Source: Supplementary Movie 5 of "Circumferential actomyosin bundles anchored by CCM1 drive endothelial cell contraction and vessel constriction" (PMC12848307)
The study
The authors image intersegmental vessels (ISVs) in the trunk of living, anaesthetised zebrafish embryos at 2 to 4 days post fertilisation (dpf), and ask how the actin cytoskeleton of endothelial cells, which form the vessel wall, relates to cell shape and vessel diameter.

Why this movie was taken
It is part of the basic description of actin at the endothelial cortex. It shows a short stretch of one arterial ISV at 2 dpf, with no experimental treatment described. Endothelial cells express the actin reporter EGFP-UCHD (fli1:GAL4FF; UAS:EGFP-UCHD), imaged by high-resolution spinning disk confocal microscopy. The vessel runs roughly top to bottom. Two panels appear to show the same view: left, inverted greyscale (darker means more signal); right, a colour scale that appears to run from black and purple (low) through orange to white (high). The printed clock runs from 2 to 22 min over 21 frames, about 1 min apart; the bar above the clock appears to mark progress. Scale bar 5 µm. Whether one side or the whole vessel depth is projected is not stated for this movie.

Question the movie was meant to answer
How is cortical actin arranged in these cells, does the arrangement change over minutes, and what does the cell outline do meanwhile?

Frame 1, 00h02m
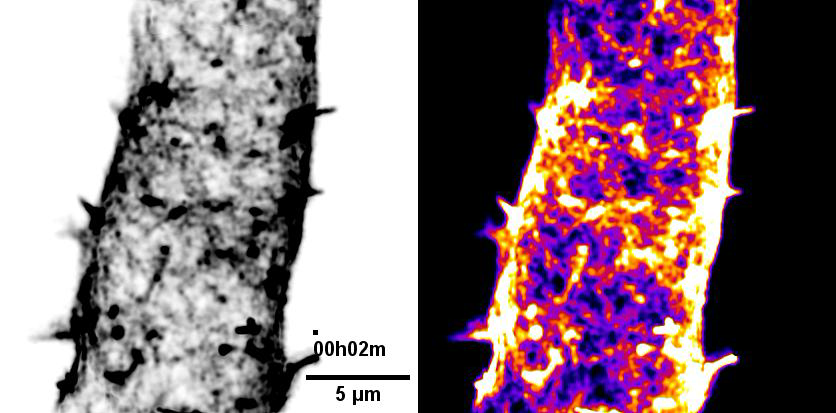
The endothelial cells here form the wall of an arterial ISV, a narrow tube that at 2 dpf normally carries blood from the dorsal aorta. Each cell is a thin, curved sheet, with blood pressure and flow acting on its luminal face and matrix and neighbouring tissue on its outer face. Beneath the membrane, a cortex of actin filaments, crosslinkers and myosin normally sets tension and resists deformation, while filament turnover lets it remodel. EGFP-UCHD binds filamentous actin, so its signal reports where filaments are dense, but not their tension or turnover directly.

At this moment the cortex is a fine, irregular meshwork across the wall, with submicron filament-poor gaps between denser strands and no dominant array of long parallel cables. Denser patches are embedded in it, some in a broken row across the vessel, along with a short thin bundle. Some round spots could be small protrusions seen end-on. Actin is strongest along both flanks, perhaps partly because the curved wall is viewed edge-on there, though junctions or thicker bundles could contribute. Short, actin-rich, filopodia-like spikes project outward from a tube roughly 8–10 µm wide. The coming minutes will test whether mesh and patches persist or reorganise, and whether the cell outline moves with them.

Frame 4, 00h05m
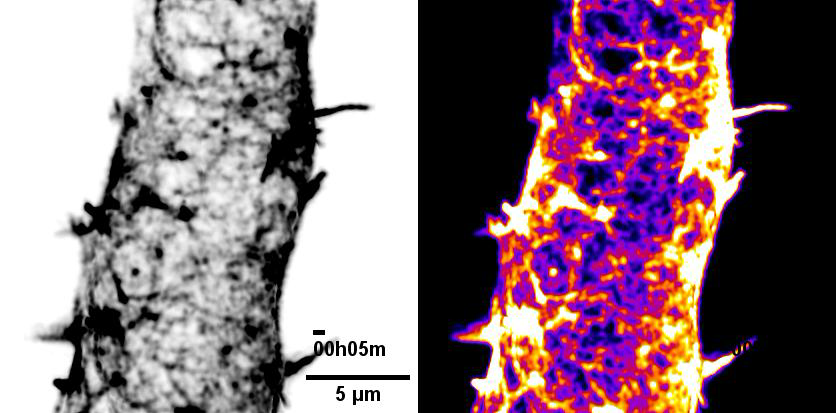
The endothelial cells are rebuilding their cortex within minutes while the tube starts to narrow slightly, by roughly 0.3–0.5 µm in its uppermost and lowest stretches. The meshwork persists as a texture, but most individual strands cannot be followed from one minute to the next, so filaments are probably turning over, sliding or both on that timescale.

Denser assemblies last longer but change shape. The broken row across the wall loses its far portion, while its remaining patches draw into an oblique bar and then a thicker cluster near one flank. A stable junction would be expected to persist, so this row was more likely a transient cortical assembly. Elsewhere, a large flank patch thins, another extends inward, and curved strands form around filament-poor areas, perhaps through local polymerisation or myosin-driven gathering.

On the outer surface, one filopodium lengthens from about 1 to 2.5 µm, mostly in the first minute, and a shorter neighbour thickens and grows. In other cells, filament elongation at the tip drives such growth.

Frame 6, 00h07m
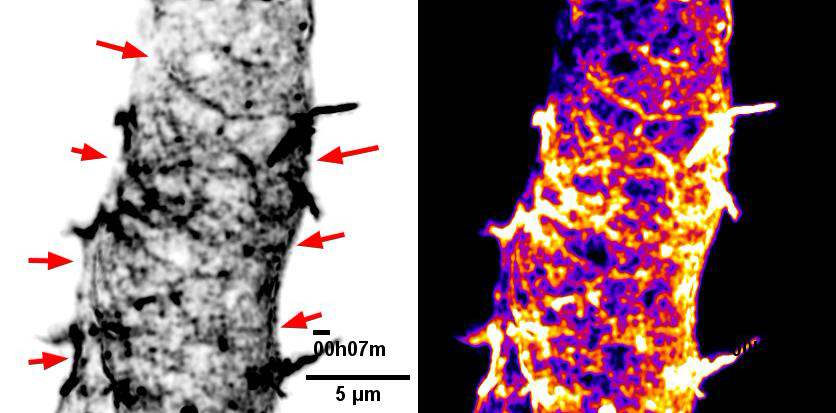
The endothelial cells build a dense, transversely biased cortex across the wall while compact flank stores shrink and the tube narrows a little more. The thick band along one flank thins, leaving an oblique bar, and the lower patch on the opposite flank breaks into spots and strands. Curvature alone therefore cannot explain the strong flank signal; much of it was remodelling actin.

In the last minute the mid-wall mesh densifies, and a sagging strand about 7 µm long runs most of the way across the upper wall to the dense patch beside the long filopodium. Finer strands below also lie closer to the circumference than to the long axis. The authors' arrows stand on both flanks, often opposite one another, so they probably mark where such bundles meet the membrane. Myosin pulling filaments into alignment or new crosslinking could assemble them this fast. The filament-poor oval first gains a sharp rim, then largely fills in, so such gaps are temporary.

The wall lies about 0.3–0.6 µm further in over much of the stretch. That fits pull by transverse bundles, but pressure or tissue movement is not excluded. The long filopodium shortens to about 2 µm and thickens, while its neighbour swings from one side to the other.

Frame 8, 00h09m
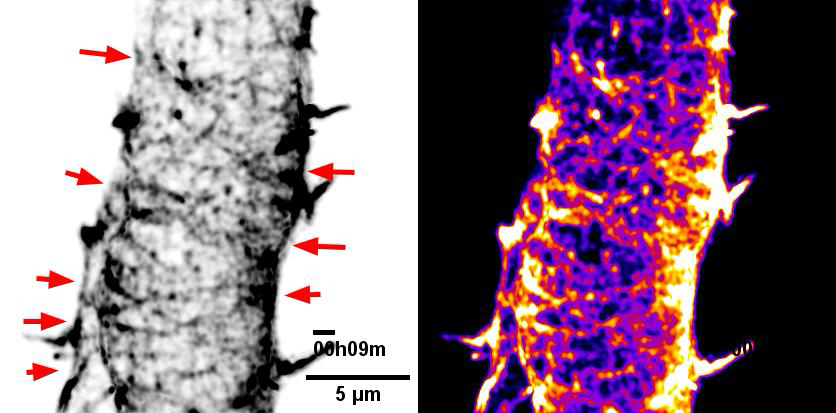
The endothelial cells dismantle much of the dense mid-wall cortex they had just built, while actin is kept or gained at the flanks. The long sagging strand breaks up within the first minute, which argues against a stable junction and favours short-lived cortical bundles. By 9 min the mid-wall mesh is sparser, but the lower flank band has thickened. Uniform bleaching cannot explain that; local disassembly with new assembly or flow toward the flank could, though a slight focus shift may contribute.

Finer strands now run across the lower wall, roughly around the tube's circumference, between stretches of flank that the authors' arrows mark on both sides. In fly tracheal tubes, small actin clusters fuse around the circumference into cables, with help from myosin II (PMC10808230); something similar may happen here. The lower tube gains only about 0.1 µm of narrowing in these two minutes, but it is already some 0.7 µm narrower than at 2 min. A beaded line just inside the opposite flank outlasts the mesh, so it may be a junction or cell margin.

The long filopodium thins, the one below it shrinks to a stub and regrows in a new direction, and a hooked protrusion opposite retracts into a knob.

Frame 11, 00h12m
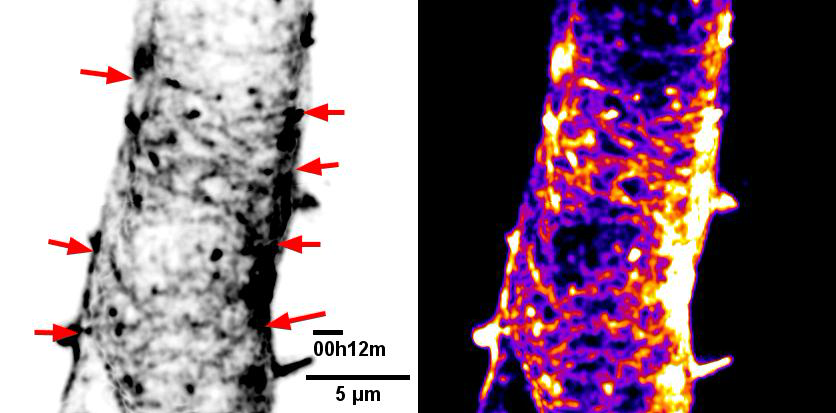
The endothelial cells thin their wall cortex again, then rebuild it within one to two minutes with its strands lying around the tube. The mesh is faintest at 10 min. By 11 min the upper-middle wall is dense again, and at 12 min it is a web of short strands and round spots. These look oblique only because the vessel itself leans; they lie close to its circumference. The lower flank band has also thickened. Such recovery is not bleaching, and its patchiness makes focus alone unlikely; probably filaments disassemble and reassemble locally.

A filament-poor area several micrometres across lies just below this web and stays throughout, so not all gaps are brief. Opposite the thick band, the beaded line fades in part, weakening the junction reading.

The tube narrows by about 0.6 µm beside the transverse web, mainly between 10 and 11 min as the web returns, and by about 0.3 µm lower down. Circumferential strands pulling the flanks together would act in this direction, but pressure changes or tissue movement could too.

The long filopodium retracts to a knob, as does the branched spike on the opposite lower flank; the lowest filopodium persists, so protrusions are controlled locally.

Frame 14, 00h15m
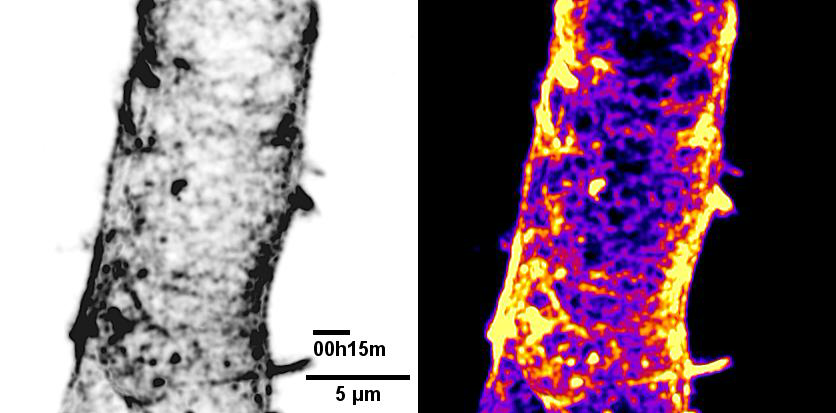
The endothelial cells build and dismantle circumferential bundles within about two minutes. At 13 min a nearly straight strand, not yet continuous at 12 min, spans most of the lower wall; a second, just above it, runs from mid-wall into the thick flank band. At 14 min the two lie roughly parallel, nearly 2 µm apart, the lower one now beaded, and the authors' arrows mark both flanks at their level. By 15 min the lower one is a clump near one flank with fainter fragments elsewhere. Local polymerisation, or myosin aligning and then clustering filaments, could produce this sequence; such speed argues against a stable junction.

The thick flank band where these strands ended thins and breaks into spots. This was under way by 14 min, so the altered display of peak signal at 15 min cannot alone explain it. The filament-poor area that lasted through 12 min fills with fine mesh by 14 min, so it too was temporary.

As the upper web thins, the wall beside it moves outward by about 0.5 µm, undoing roughly half of its narrowing. The lower tube, where the bundles ran, instead stays narrow at about 9 µm. Falling tension above and held tension below would fit, but pressure or tissue movement remains possible. A thin new spike emerges above the knobbed protrusion, while the lowest filopodium persists.

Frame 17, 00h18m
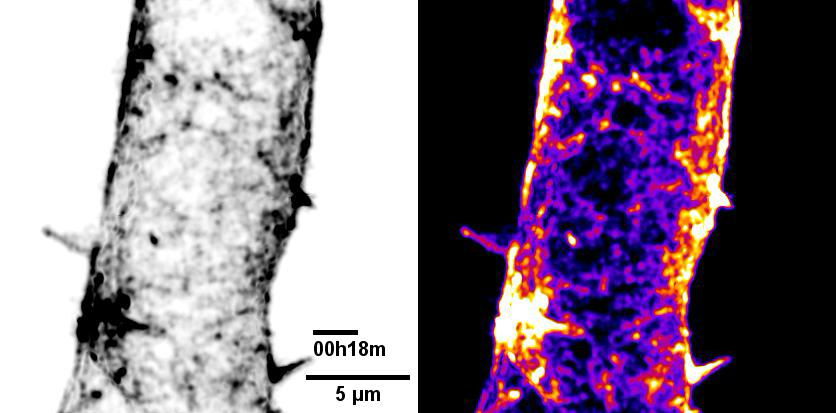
The endothelial cells concentrate actin in one flank cluster while the neighbouring wall cortex thins and loses its circumferential order. Fine transverse strands still cross the middle of the wall above the cluster at 16 min, but by 18 min little directional bias remains there. Separate patches on the lower flank merge by 16 min into a dense mass around a small gap, which then closes. In the last minute a tapered bundle nearly 2 µm long extends from it across the wall. Mesh beside the cluster is already sparser by 17 min, so myosin may be pulling filaments in; local disassembly with new polymerisation at the cluster would look the same. The flank band opposite is thinner by 16 min, while upper on that side actin spreads inward and curved strands border filament-poor areas.

A thin oblique line below the cluster survives throughout, unlike the mesh, and may be a cell margin or junction.

Just above the cluster, a faint nub grows steadily into a filopodium about 2.5 µm long, probably by tip polymerisation; the thin spike opposite has all but vanished by 16 min. The lower tube stays about 1 µm narrower than at 2 min, with no further constriction as the cluster grows, while the uppermost stretch widens by about 0.4 µm. The narrow state therefore outlasts the visible transverse strands.

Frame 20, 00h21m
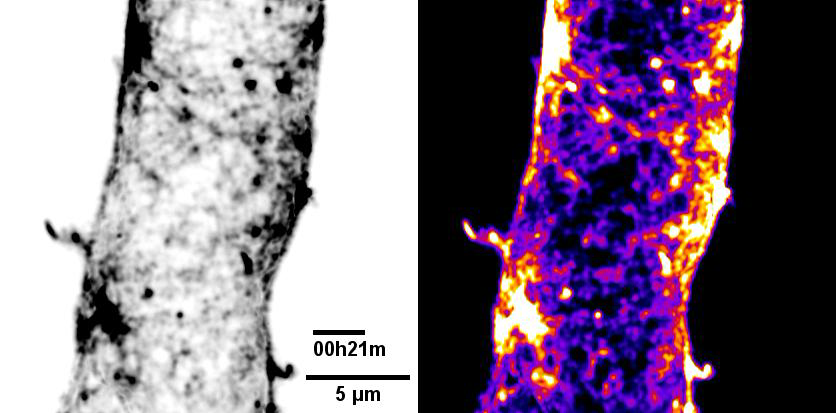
The endothelial cells assemble a branched cortical network across the upper wall and take it apart within about two minutes. At 18 min the strands are separate and curved; by 19 min they thicken and join into links running almost from flank to flank around filament-poor areas. By 20 min they have broken into short pieces, and by 21 min a different, beaded oblique line crosses the same area. Local polymerisation and crosslinking, with myosin pulling and breaking links, could produce this.

Bright round spots about 0.5 µm wide then appear, especially in the upper wall. They may be compact filament foci, or short protrusions seen end-on. The flank cluster persists and changes shape, although its tapered bundle is lost; dense patches are longer-lived than strands. The thin line below it is indistinct by 21 min, weakening my junction reading.

The newer filopodium shortens, beads and kinks, and the lowest one curls into a hook, perhaps as their bundles buckle or lose tip support. The uppermost tube widens by a further 0.4 µm or so, even though the network formed just there, while the lower tube remains narrow. A brief branched network therefore need not pull the wall in.

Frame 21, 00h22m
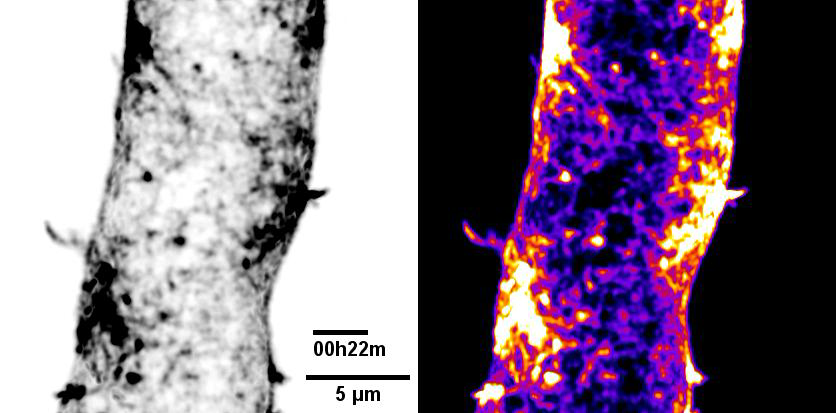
The endothelial cells gather actin at one flank while clearing the round foci from the upper wall. Most of the bright spots seen there at 21 min are gone or much smaller, and new ones sit lower in the wall, so these are brief foci or protrusions, not fixed structures. The oblique beaded line has also broken up, leaving a finer strand near one flank.

Midway down the opposite flank, scattered patches fill into a dense oblique mass, and the knob beside it extends into a pointed spike about 1 µm long. Local polymerisation could feed both, though the link is a guess. The large flank cluster persists but lengthens and sheds strands and spots into the wall. A lumpy new protrusion appears below it, while the lowest filopodium loses its hook and shrinks to a stub.

The outline barely moves in this minute, but the tube has changed shape since 2 min. Its lower stretch is about 1 µm narrower, reached by 13 min and held since; its uppermost stretch is about 0.7 µm wider; the part between narrowed and recovered. The cells have thus rebuilt their cortex repeatedly while the wall moved in opposite directions in different places.

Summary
The endothelial cells line the ISV with an F-actin cortex that they rebuild within minutes. At 2 min it is a fine mesh with dense patches, strongest along the flanks and without clear direction. The mid-wall pattern keeps only about half its resemblance to itself after one minute and little after four; flank clusters last longer. From about 4 to 16 min the mid-wall filaments are weakly but repeatedly biased around the tube: a long sagging strand crosses at 7 min, a transverse web forms at 11–12 min, and two parallel circumferential bundles span much of the lower wall at 13–14 min. This order fades by 17–18 min. A branched network then forms and breaks in the upper wall, and actin gathers in flank clusters beside a sparse mid-wall. Filopodia extend, bend and retract independently.

The outline changes with place. The lower tube narrows from about 10.2 to 9.0 µm by 13 min and stays near 9.2 µm. The upper-middle stretch narrows from about 9.5 to 8.6 µm by 12 min and recovers by 21 min. The top first narrows by about 0.6 µm, then ends about 0.7 µm wider than it began.

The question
Largely answered for arrangement, partly for cause. Cortical actin is an irregular mesh in which transient circumferential bundles assemble, meet the flanks and break up within one to three minutes. The authors describe this movie as showing circumferential bundles anchored to the cell membrane, and their arrows at 6–14 min stand on the flanks where transverse strands arrive. The wall moves inward during the minutes when transverse strands are most evident. This fits circumferential contraction, but narrowing in the lower tube begins before the alignment is clear, and pressure or tissue movement could also move the wall. Membrane, lumen and myosin are not labelled here. In a companion movie of the study, transverse actin bands in another arterial ISV line up with myosin II, which makes a contractile role plausible.

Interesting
1. The lower tube narrows mainly while strands cross it and then stays narrow after they are gone, whereas the upper-middle wall springs back. Bundles may ratchet the wall in some places and only pull it briefly in others. Confidence is moderate for the outline, low for the mechanism. Test: image actin and myosin with a membrane and plasma marker, and cut bundles before and after narrowing.

2. Circumferential strands appear, bead and clump toward a flank, as from 13 to 15 min. In fly tracheal tubes, actin nanoclusters fuse around the circumference into cables, with help from a formin and myosin II (PMC10808230). Here the sequence may run both ways, from clusters to bundles and back. Confidence is low to moderate. Test: faster imaging, with formin or myosin inhibition.

3. Dense flank clusters outlast strands and shift sides, thick on one flank at 12 min and on the other at 18 min. They may be actin stores, bundle anchors or assembly sites; a new filopodium also grows just above one. I am confident of the redistribution, not of its role. Test: photoactivate actin in a cluster and follow it, alongside Arp2/3 or formin reporters.

